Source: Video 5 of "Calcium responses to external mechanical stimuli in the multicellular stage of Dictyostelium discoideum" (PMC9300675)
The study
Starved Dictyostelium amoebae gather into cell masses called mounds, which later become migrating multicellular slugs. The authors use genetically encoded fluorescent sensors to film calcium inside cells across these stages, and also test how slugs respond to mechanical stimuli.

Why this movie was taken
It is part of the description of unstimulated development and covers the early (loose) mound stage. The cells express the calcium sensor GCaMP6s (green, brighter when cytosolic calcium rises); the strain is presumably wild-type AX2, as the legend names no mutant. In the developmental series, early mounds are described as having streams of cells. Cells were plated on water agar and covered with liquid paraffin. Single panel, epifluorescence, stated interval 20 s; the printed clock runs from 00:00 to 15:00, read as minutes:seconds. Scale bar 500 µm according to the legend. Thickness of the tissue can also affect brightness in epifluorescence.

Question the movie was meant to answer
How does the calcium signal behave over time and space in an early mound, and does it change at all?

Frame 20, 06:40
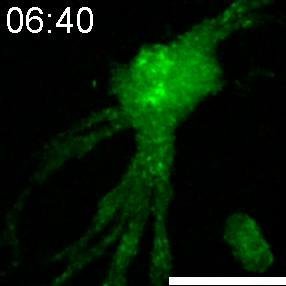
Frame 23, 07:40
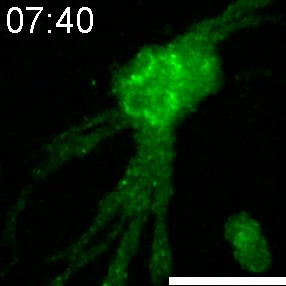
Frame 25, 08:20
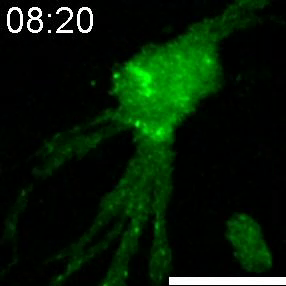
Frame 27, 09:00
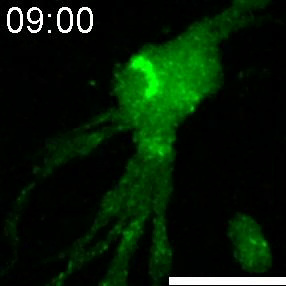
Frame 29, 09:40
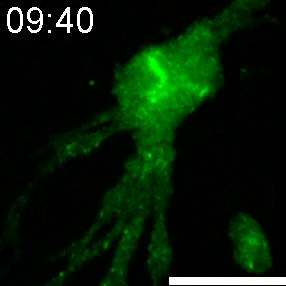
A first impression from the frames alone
Three successive fronts cross the same place at nearly the same slow speed, whatever the recovery time. Seen, by rough tracking on the close-ups: the centre-facing edge of the front covers almost the same ground at 06:20-07:40, 09:20-10:40 and 13:40-15:00, each time at about 50 µm/min. The waiting time at a given point was about 3 min 20 s before the second passage and about 4 min 25 s before the third. The notes explain the slow speed by incomplete recovery, but a longer rest did not clearly speed the front up. Inference: the speed may be set by the place. Cells flowing in against the wave, a thickness gradient that tilts the front in depth, or poorer coupling would each do this. The longer second interval is also notable, because from other work cAMP periods usually shorten during development.

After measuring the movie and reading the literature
Repeated slow calcium waves in a slime-mould mound
In one young slime-mould mound, three calcium waves cross the same patch at about the same slow speed without a clear effect of how long the patch had rested, although an earlier wave crossed it faster and waves in neighbouring tissue mostly go faster after longer rests.

Not tested: a second mound, cell flow with a working control, depth, and front curvature. What follows concerns one mound.

The bands the first reader followed are real. On kymographs timed by the printed clock, three calcium fronts sweep from the lobe toward the centre, at roughly 6-9, 8-12 and 13-15 min. Two 20-s frames are missing, at 05:00 and 10:20, and were allowed for. The fronts move at about 55-70 um/min on the upper line, a little above the reader's 50, and at 55-86 on the lower. Local rest was about 3.3 min before the second passage and 4.6-4.9 min before the third. Synthetic fronts at 60 and 100 um/min were recovered correctly.

The reader left out an earlier wave, at 01:00-02:40, which spread over overlapping ground at 73-113 um/min on the upper line and at higher apparent speed below, although one of its leading-edge fits was only 65. Part of its speed may be near-synchronous firing. It means the first slow front had rested about 6 min, the longest of all.

Did rest matter in the corridor? Only 2 of 5 comparisons go the way recovery predicts, most with overlapping intervals. The clearest one in favour is 68 against 54 um/min on the lower line. On the upper line there was no gain from rest. This part supports the reader's doubt.

Outside the corridor the pattern is different: speed follows rest in 10 of 11 comparisons, from four wave pairs that share tissue. In the south neck a front ran at 104 um/min after 5.6 min and 92 after 3.6. Movie 6 is evidently the same mound later; along its axis speeds were 112, 88, 77 after 5.0, 3.9, 3.4 min. That is what dispersion in an excitable medium predicts, but development also advances between waves. The first stretch of the neck is an exception, 72 after 5.2 min. The same front with similar rest ran at 54-63 in the corridor and 92 in the neck, so location or front shape matters too. That short curved arcs with free ends are slowed is my inference.

The paper shows this mound, its periods and a south-stream kymograph; I found no mound wave speed. Its periods lengthen from 2.95 to 4.60 min between early and late mounds, as cAMP periods do, so the longer last interval is expected. Slower waves at shorter periods, and spiral tips at 40-50 um/min, are described for cAMP. What remains is a small calcium example of known wave behaviour.

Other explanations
1. Speed set by the place (reader). For: W2-W4 are alike within about 15-20% on the upper line despite rests of 3.3-6.2 min; no consistent rest effect in the corridor (2 of 5); corridor slower than neck. Against: W1 was faster on overlapping ground, though this may be apparent phase speed of near-synchronous firing; W2 and W3 differ on the lower line (68 against 54). About 20%.

2. Inflow of cells against the wave as the main cause. The correlation map gave only 0 or 13 um/min (one-pixel steps), non-zero values pointing with the wave; no known-shift control, and the wave contaminates the match, so uninformative. Published cell speed peaks near 7 um/min in aggregation (PMC10027319), too small to turn about 92 into 60 (inference). About 5%.

3. Thickness gradient or front tilt in depth. Single epifluorescence view; not testable. About 8%.

4. Artefact or moving fold of tissue. Against: repeated narrow bands at several times published cell speed, clock gaps handled, little saturation, and the paper reports no oscillation in iplA- cells. About 3%.

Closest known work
Nearest: PMC10027319 (opened by passages). cAMP waves become more frequent, slower and thinner; planar speed halves as period falls, read as the dispersion relation; spiral tip speed falls from 100-120 to 40-50 um/min; slow multi-armed waves in later aggregates. Same: slow waves near the centre, speed tied to recovery and curvature. What is left: a calcium reporter, a loose mound, repeated fronts at one place, and an unclear rest effect in that patch.
PMC6345914 (opened by passages): cAMP periods 5.62, 2.47, 4.70 min, so intervals lengthen again in tight mounds. No repeated-place speed test in the passages read.
PMC6478855 (opened by passages): complex cAMP dynamics at the stream-to-mound transition, multi-armed spirals in tgr mutants, about 200 um/min in slugs.
PMC9300675 (source, opened).
Siegert and Weijer 1995, waves in mounds: seen only as a citation in PMC6478855, not opened.

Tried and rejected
PIV for cell flow: one-pixel resolution, no shift control, inconclusive. Rest before W1 from movie 2 (movie 5 matches its frames 563-601): clipped display and about 48 s sampling, not usable. First movie 6 analysis missed a skipped 15:40 frame; redone in a check. Short-segment fits were unstable and are not relied on; the short corridor segments of a check share this weakness. No movie 8 kymograph was made.

